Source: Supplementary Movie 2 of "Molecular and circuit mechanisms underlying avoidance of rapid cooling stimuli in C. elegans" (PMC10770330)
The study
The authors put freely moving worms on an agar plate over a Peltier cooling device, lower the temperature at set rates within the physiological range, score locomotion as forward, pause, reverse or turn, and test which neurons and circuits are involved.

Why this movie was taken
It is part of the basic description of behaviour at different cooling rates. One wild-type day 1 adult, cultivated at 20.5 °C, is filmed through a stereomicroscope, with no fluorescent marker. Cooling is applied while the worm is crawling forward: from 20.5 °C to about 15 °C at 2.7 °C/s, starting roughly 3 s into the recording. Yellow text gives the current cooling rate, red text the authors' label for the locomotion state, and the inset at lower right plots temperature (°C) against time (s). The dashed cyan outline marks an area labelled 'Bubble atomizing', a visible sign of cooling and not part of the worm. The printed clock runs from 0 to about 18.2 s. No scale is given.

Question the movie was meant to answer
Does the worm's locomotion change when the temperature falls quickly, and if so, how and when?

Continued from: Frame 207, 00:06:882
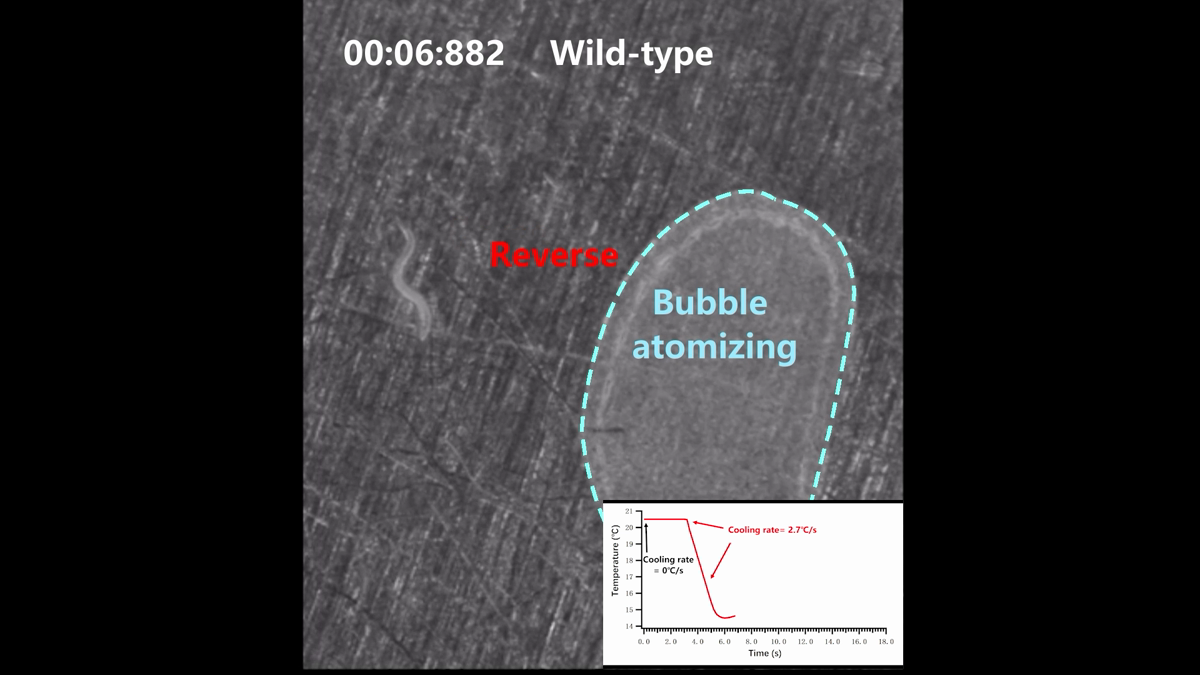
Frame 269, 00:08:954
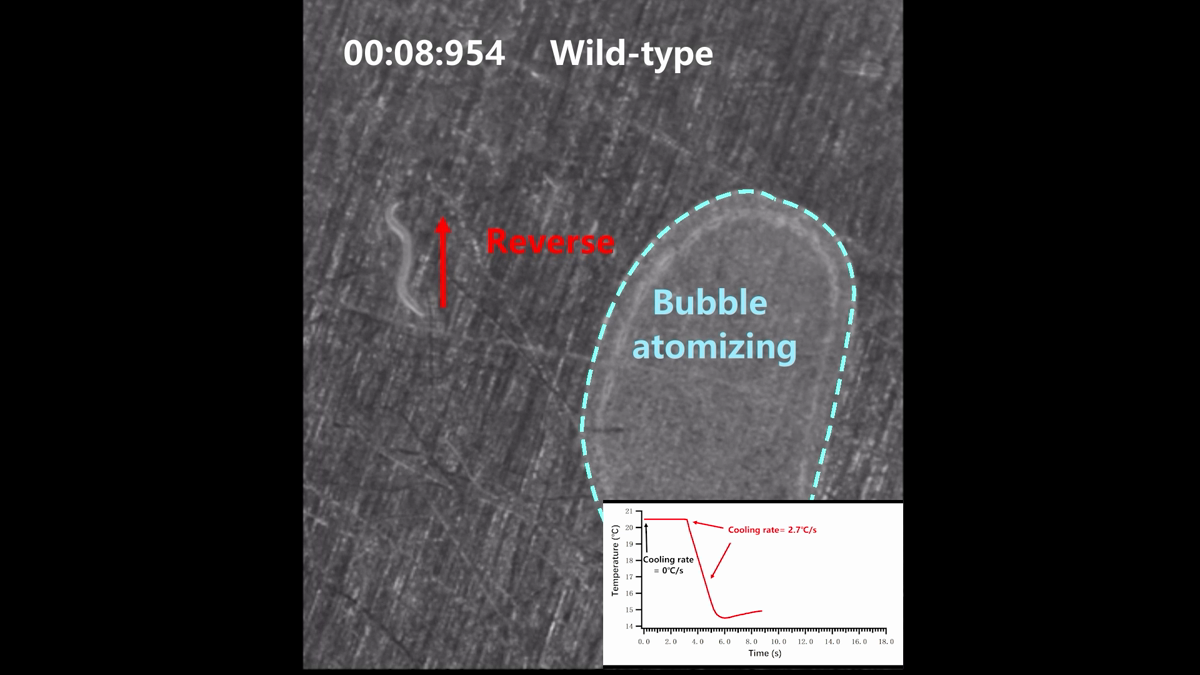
The worm is now crawling backward, so its motor network has switched state rather than simply shut down. Backing starts almost as soon as it is scored: by about 7.05 s the tail curls to one side and the head begins to draw back, and by 7.3 s the body has slid back about 8% of its length. A new bend then forms at the tail, while the bends ahead of it stay nearly fixed on the agar as the body slides back through them. The bends therefore pass headward along the animal, the reverse of the baseline pattern, and the worm retreats by nearly a fifth of its length in 2 s.

AVA has probably gained control and shifted drive to A-type motor neurons. Because the agar is still only 14.6–14.9 °C, muscles that can propel the body here were not simply blocked by cold during the pause. Travel is roughly 60% of the baseline pace, so cold may still slow muscle or neurons, or the command may be weak. Rewarming of only about 0.4 °C accompanies the retreat, leaving delayed cooling signals or persistent cold as likelier triggers, though a spontaneous reversal remains possible.

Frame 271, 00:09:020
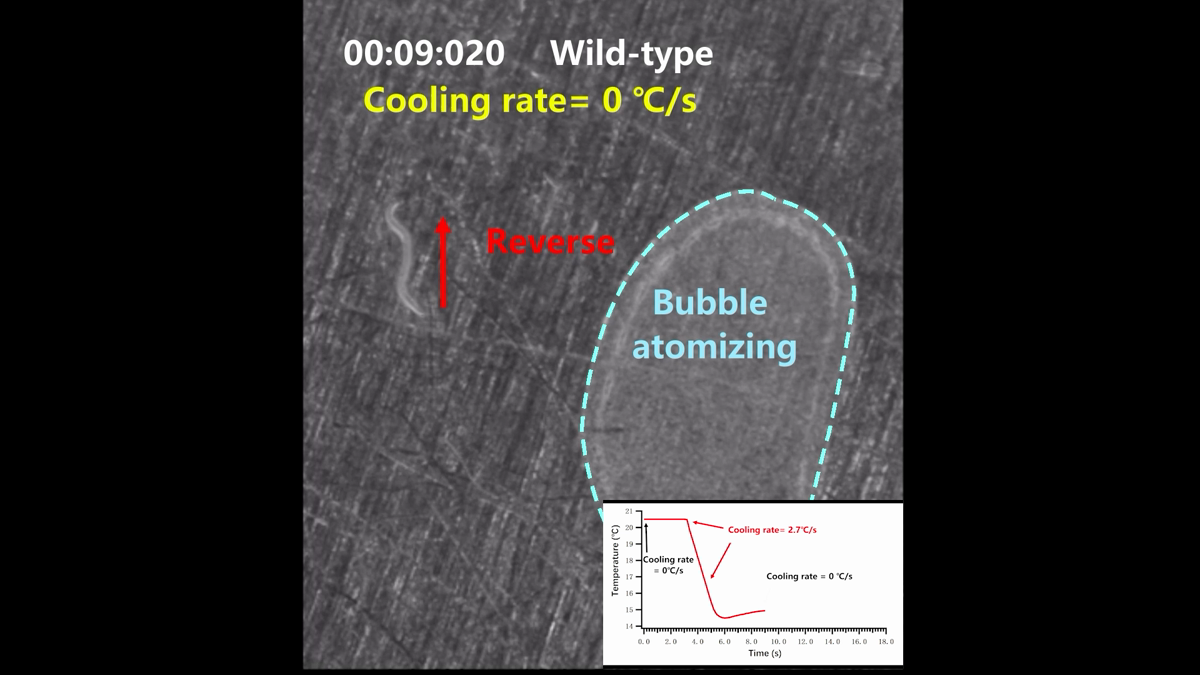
The worm is still in its reverse motor state, with no visible change over these 0.07 s. Its tail bend, mid-body curve and straightened head keep their places. At its recent backing pace it would shift by only about 0.6% of its length, so this is too short to tell continued reversal from a brief halt.

The authors now mark the cooling rate as 0 °C/s, but for the worm this is not a new stimulus. The agar stopped falling near 6 s and has since crept up to about 14.9 °C, so the reversal was already under way well before this label and cannot be a response to it. The animal remains about 5.6 °C below its cultivation temperature. If it keeps backing up, AVA-driven output would be outlasting the drop by several seconds, sustained either by persistent activity in the command circuit or by neurons reporting absolute cold.

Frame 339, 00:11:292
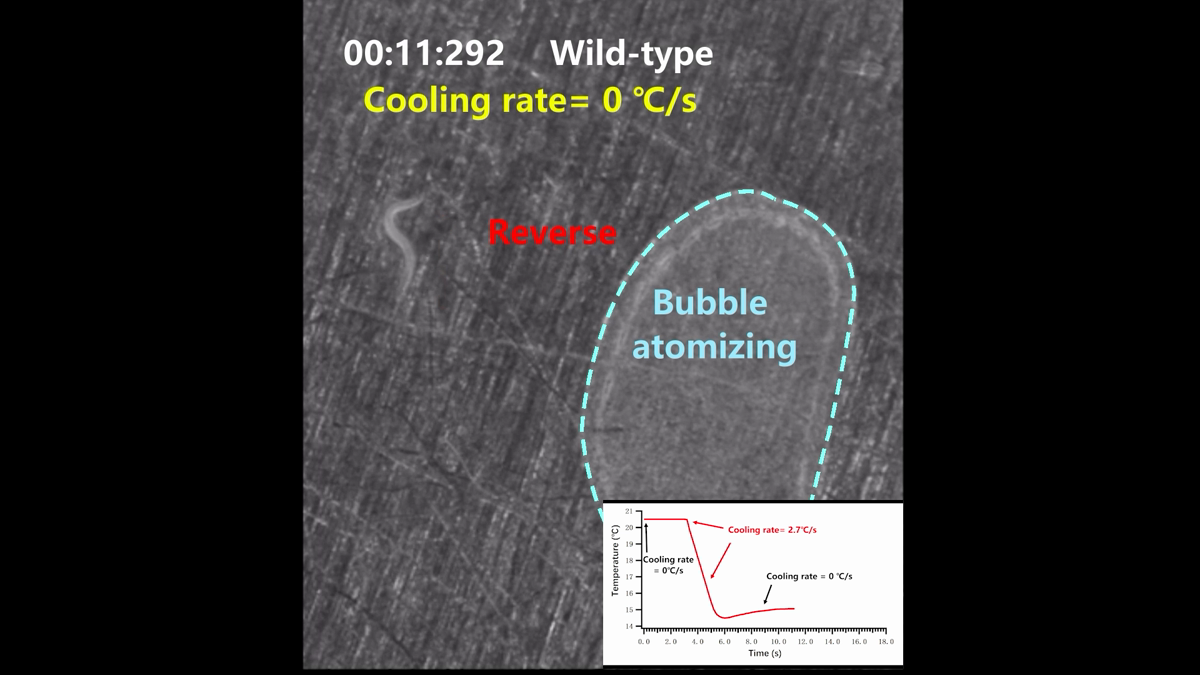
The worm halts part-way through its reversal and then resumes it, so the backward state survives a break and outlasts the temperature drop by about 5 s. From about 9 to 10.1 s the tail and body bends stay fixed on the agar while the head hooks sharply to one side and straightens again. From about 10.2 s the tail swings out and extends the new bend first seen there, the body slides back through the bends in front of it, and the head is drawn in behind, for a retreat of about a fifth to a quarter of body length. These bends are moving headward along the animal, as A-type motor neurons under AVA command should produce.

A halt with head swings also broke the forward run before cooling, so such breaks are probably part of this worm's ordinary movement. Once under way, backing roughly matches the baseline pace, which weakens the earlier suggestion that cold was limiting the muscles.

The agar has levelled off near 15 °C, so neither cooling nor rewarming is needed to sustain the reversal. Persistent command-circuit activity or a signal of absolute cold probably does so.

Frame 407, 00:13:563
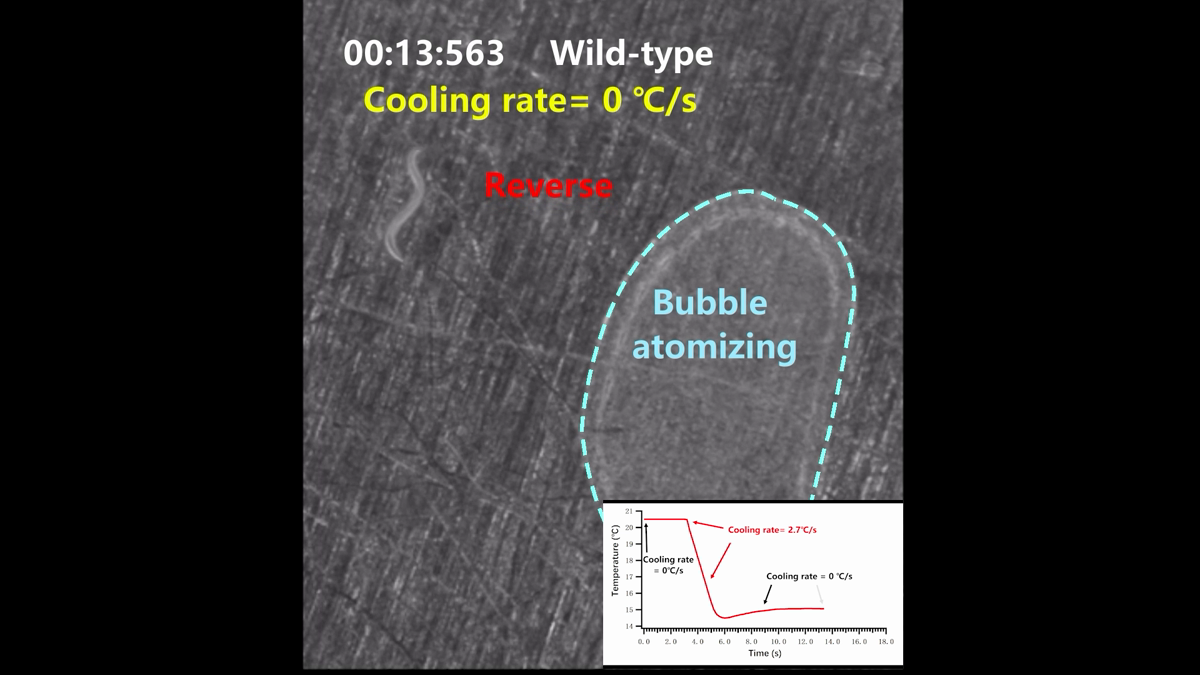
The worm sustains a strong reversal, now scored for nearly 7 s, so its command circuit is holding a stable backward state rather than making a brief withdrawal. The tail bends one way and then the other, while the older bend first behind it stays nearly fixed on the agar and ends up close to the head. Bends are therefore still being made at the tail and passed headward, as A-type motor neurons driven by AVA should do.

The animal retreats by about a third of its length, in uneven steps, close to its baseline pace. With the agar steady near 15 °C, this further weakens cold-slowed muscle as an explanation for the pause.

The reversal has now covered well over half a body length, which in other work puts it among long rather than short reversals. Long ones also arise spontaneously during local search, averaging more than a body length (PMC8570696), so length alone does not mark this one as evoked by cold. Either persistent AVA activity or ongoing cold signalling could maintain it. Long reversals often end in a turn; none is visible yet.

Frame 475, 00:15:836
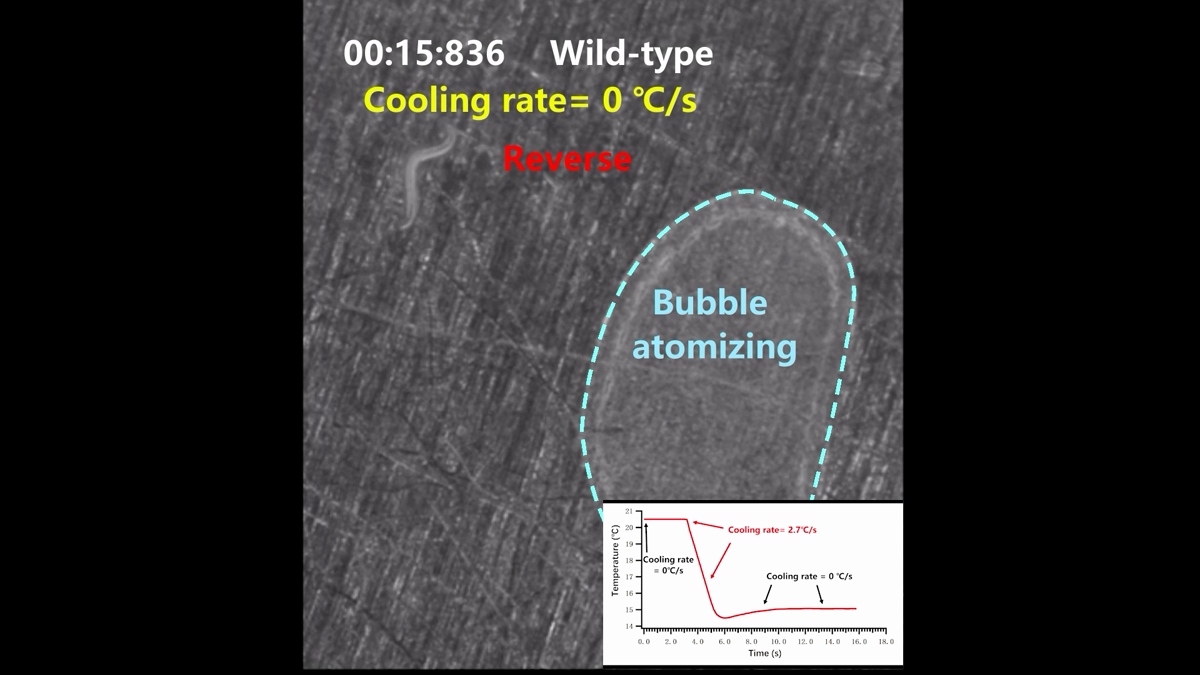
The worm keeps reversing about 9 s after this state was first scored, so its backward command outlasts the cooling ramp by several times the ramp's duration. The tail makes one sharp bend, then starts to curl the opposite way. That sharp bend and the older mid-body one stay roughly where they are on the agar as the body slides back through them, and the older one ends close to the head. In other work, A-type motor neurons can generate this rhythm themselves, with AVA setting how strongly they run (PMC5780044).

The animal retreats by about a quarter of its length, roughly two-thirds of its baseline pace and a little less than just before, although the agar stays near 15 °C. Muscle output at this temperature is therefore ample, still arguing against a cold block as the cause of the pause; the slower pace could reflect a fading command or the effort of the deep bend. Tyramine from RIM may help prolong the reversal, as it does in other work (PMC8570696), but no marker shows it. The near right-angle bend lies toward the tail, so it is not the deep head bend of a turn.

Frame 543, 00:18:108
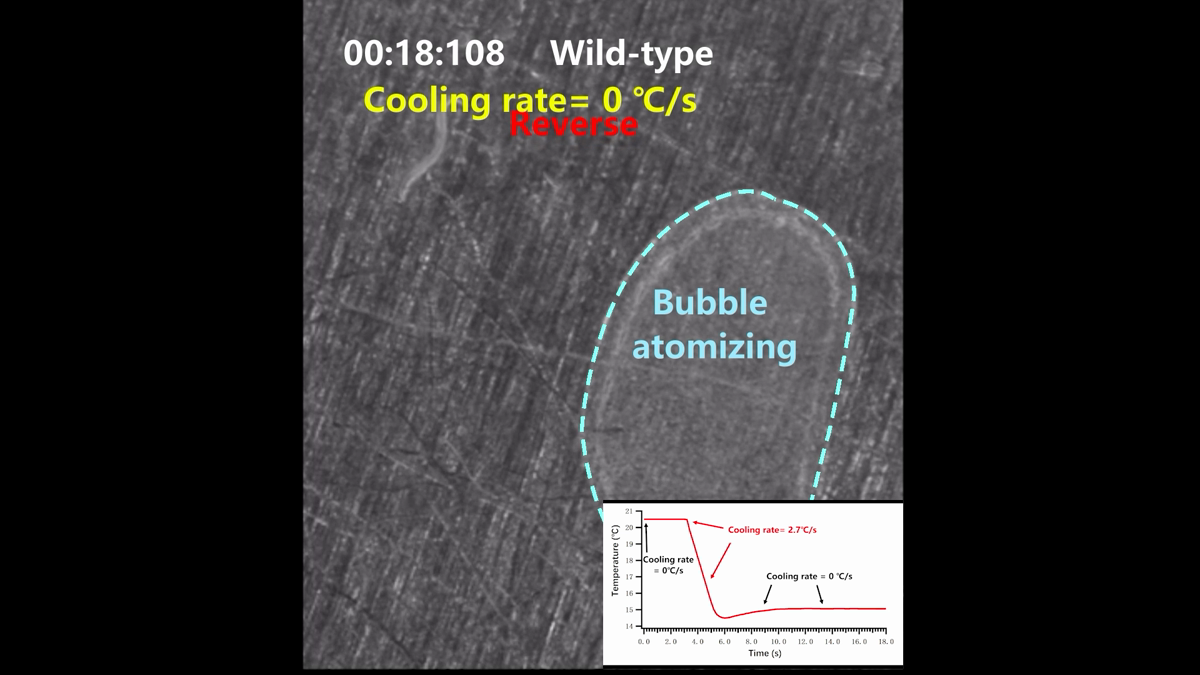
The worm is still reversing about 11 s after this state was first scored, so the backward command has far outlasted the 2–3 s fall in temperature. The body slides back through bends that stay near their places on the agar: the bend just made near the tail now lies well along the body, and the next one ends close to the head. Bends are therefore still passing headward, probably under AVA-driven A-type motor neuron output. The head retreats by about a fifth to a quarter of body length, most of it after about 17.3 s; the caption hides the tail.

From about 16.4 to 17.3 s the retreat halts and the head tip swings from side to side, as in the earlier halts. In other work, tyramine suppresses head swings during touch-evoked backing (PMC3614513). Because these swings come while backing is interrupted, they may mark moments when that suppression lapses, and they do not rule tyramine in or out.

The agar is steady near 15 °C, and no turn or forward run follows. This animal went from forward to pause to sustained reversal after cooling, with a circuit switch likelier than cold-blocked muscle, although a single trial cannot prove cause or name the neurons.

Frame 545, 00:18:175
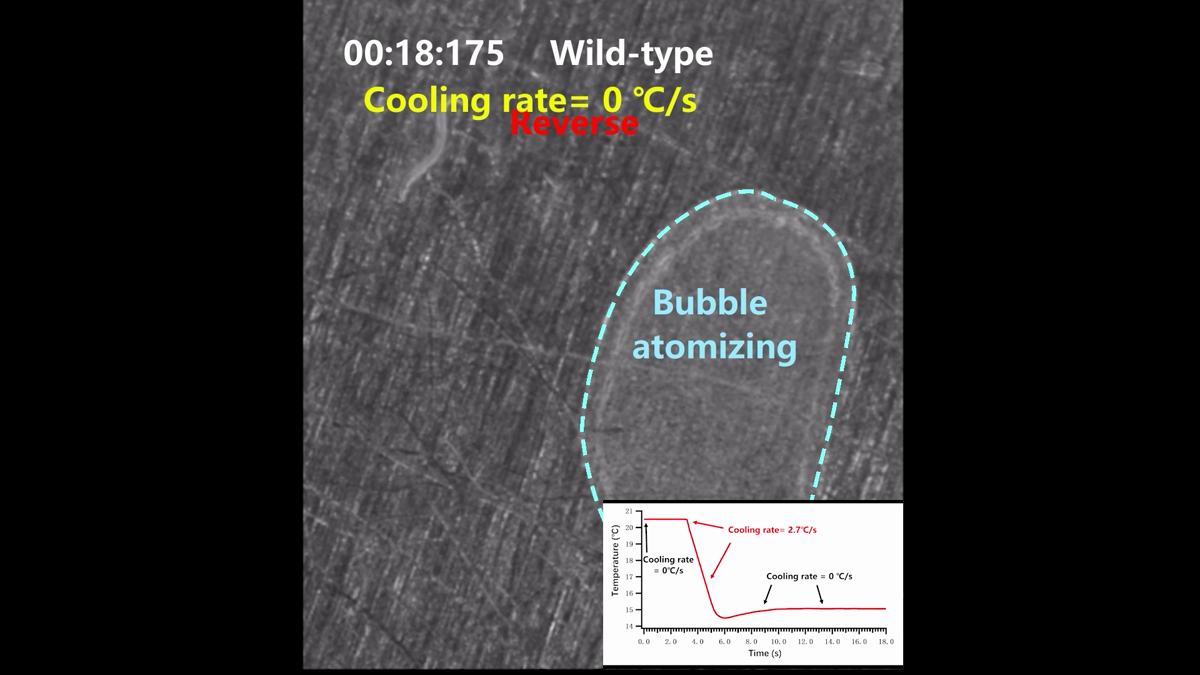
The worm has not visibly changed over these last 0.07 s, so its motor state can only be carried over from the earlier backing. The head and the visible front bend keep their places on the agar, and the caption still hides the tail. At its recent pace the animal would shift by only about 1% of its length, so the stillness neither supports nor contradicts the authors' reverse label.

The recording ends with the agar near 15 °C and the reversal unfinished, which makes its scored length of about 11.3 s a minimum. The movie therefore cannot show what ends the backward state, whether that is fading AVA drive, sensory adaptation to the cold or a turn into a new forward run. In the study's slow-cooling recording, another worm taken to about 15 °C at 0.4 °C/s kept going forward without reversing, which favours cooling rate over cold itself as the trigger. With one animal each, chance remains possible, so uncooled controls and many animals are still needed.

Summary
Bending waves propel the crawling worm, and their direction sets its direction of travel. In other work, AVB and B-type motor neurons favour forward waves, AVA and A-type favour backward ones, and sensory neurons bias the choice. At 20.5 °C the worm passed bends tailward and ran forward for about 2 s, then halted until about 3.3 s with only its head swinging. It ran forward again as cooling began (about 3.2 s) and was still advancing at 4.8 s, when the agar had reached about 16 °C. The authors score a pause from 5.0 s; forward movement died out between about 5.05 and 5.3 s. The S-shaped body and head then stayed almost still until about 6.9 s, through the minimum of about 14.5 °C near 6 s. A reversal was then scored, and backing was visible by 7.05–7.3 s. Bends now formed at the tail and passed headward, carrying the head back roughly one body length by 18.2 s, with halts of about a second, while the agar settled near 15 °C. Its largely recovered pace makes a circuit switch likelier than cold-blocked muscle, although no neuron was recorded.

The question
The movie answers partly. It clearly shows that locomotion changed around a fast temperature drop: forward at 0 and 4.811 s, pause between about 5.0 and 6.9 s (held at 6.815 s), then reversal (visible by 7.3 s, strong at 11.292 s and still scored at 18.175 s). The pause label came about 1.8 s after cooling began, while the agar was still cooling; the reversal label came at about 3.7 s, during slight rewarming. About four camera images a second limit both onsets to roughly 0.25 s. The halt before cooling shows that stopping alone is not specific to cold; the sustained reversal is the stronger evidence. In the study's slow-cooling recording, another worm cooled to about 15 °C at 0.4 °C/s halted briefly but never reversed, which points to cooling rate rather than absolute cold. One worm per rate still cannot prove cause.

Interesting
1. The worm kept running through about 4.5 °C of cooling. Downstream circuits may integrate sensory input, or need a threshold. AFD, mainly excited by warming in other work (PMC9725164), is an unlikely driver; the nociceptor ASH is a better candidate. In the study's companion recordings, the calcium signal of one ASH neuron rose about 1.5-fold from late in the same fast ramp and faded over about 10 s, while another showed no visible rise at 0.4 °C/s. Imaging ASH and AVA together at varied ramp rates and depths would show whether elapsed time, total drop or rate predicts the stop.

2. The cold pause differed from the halt before cooling: the head, which had kept swinging, was now still, and the S-shape was kept without visible slackening. A stop neuron such as RIS may arrest wave propagation while muscle tone persists (PMC6736843); cold-slowed muscle could look similar. The posture is clear, the mechanism a guess. Silencing RIS during cooling, with muscle calcium imaging, would test it.

3. The reversal was scored for at least 11.3 s, began slowly, and survived halts in which the head swung, with no visible turn. Persistent AVA activity or a lingering sensory signal could sustain it. The duration is well supported, but spontaneous reversals of about a body length occur in other work (PMC8570696), so chance remains possible. Uncooled controls, brief cooling pulses with rapid rewarming, and AVA silencing mid-reversal would help separate these.

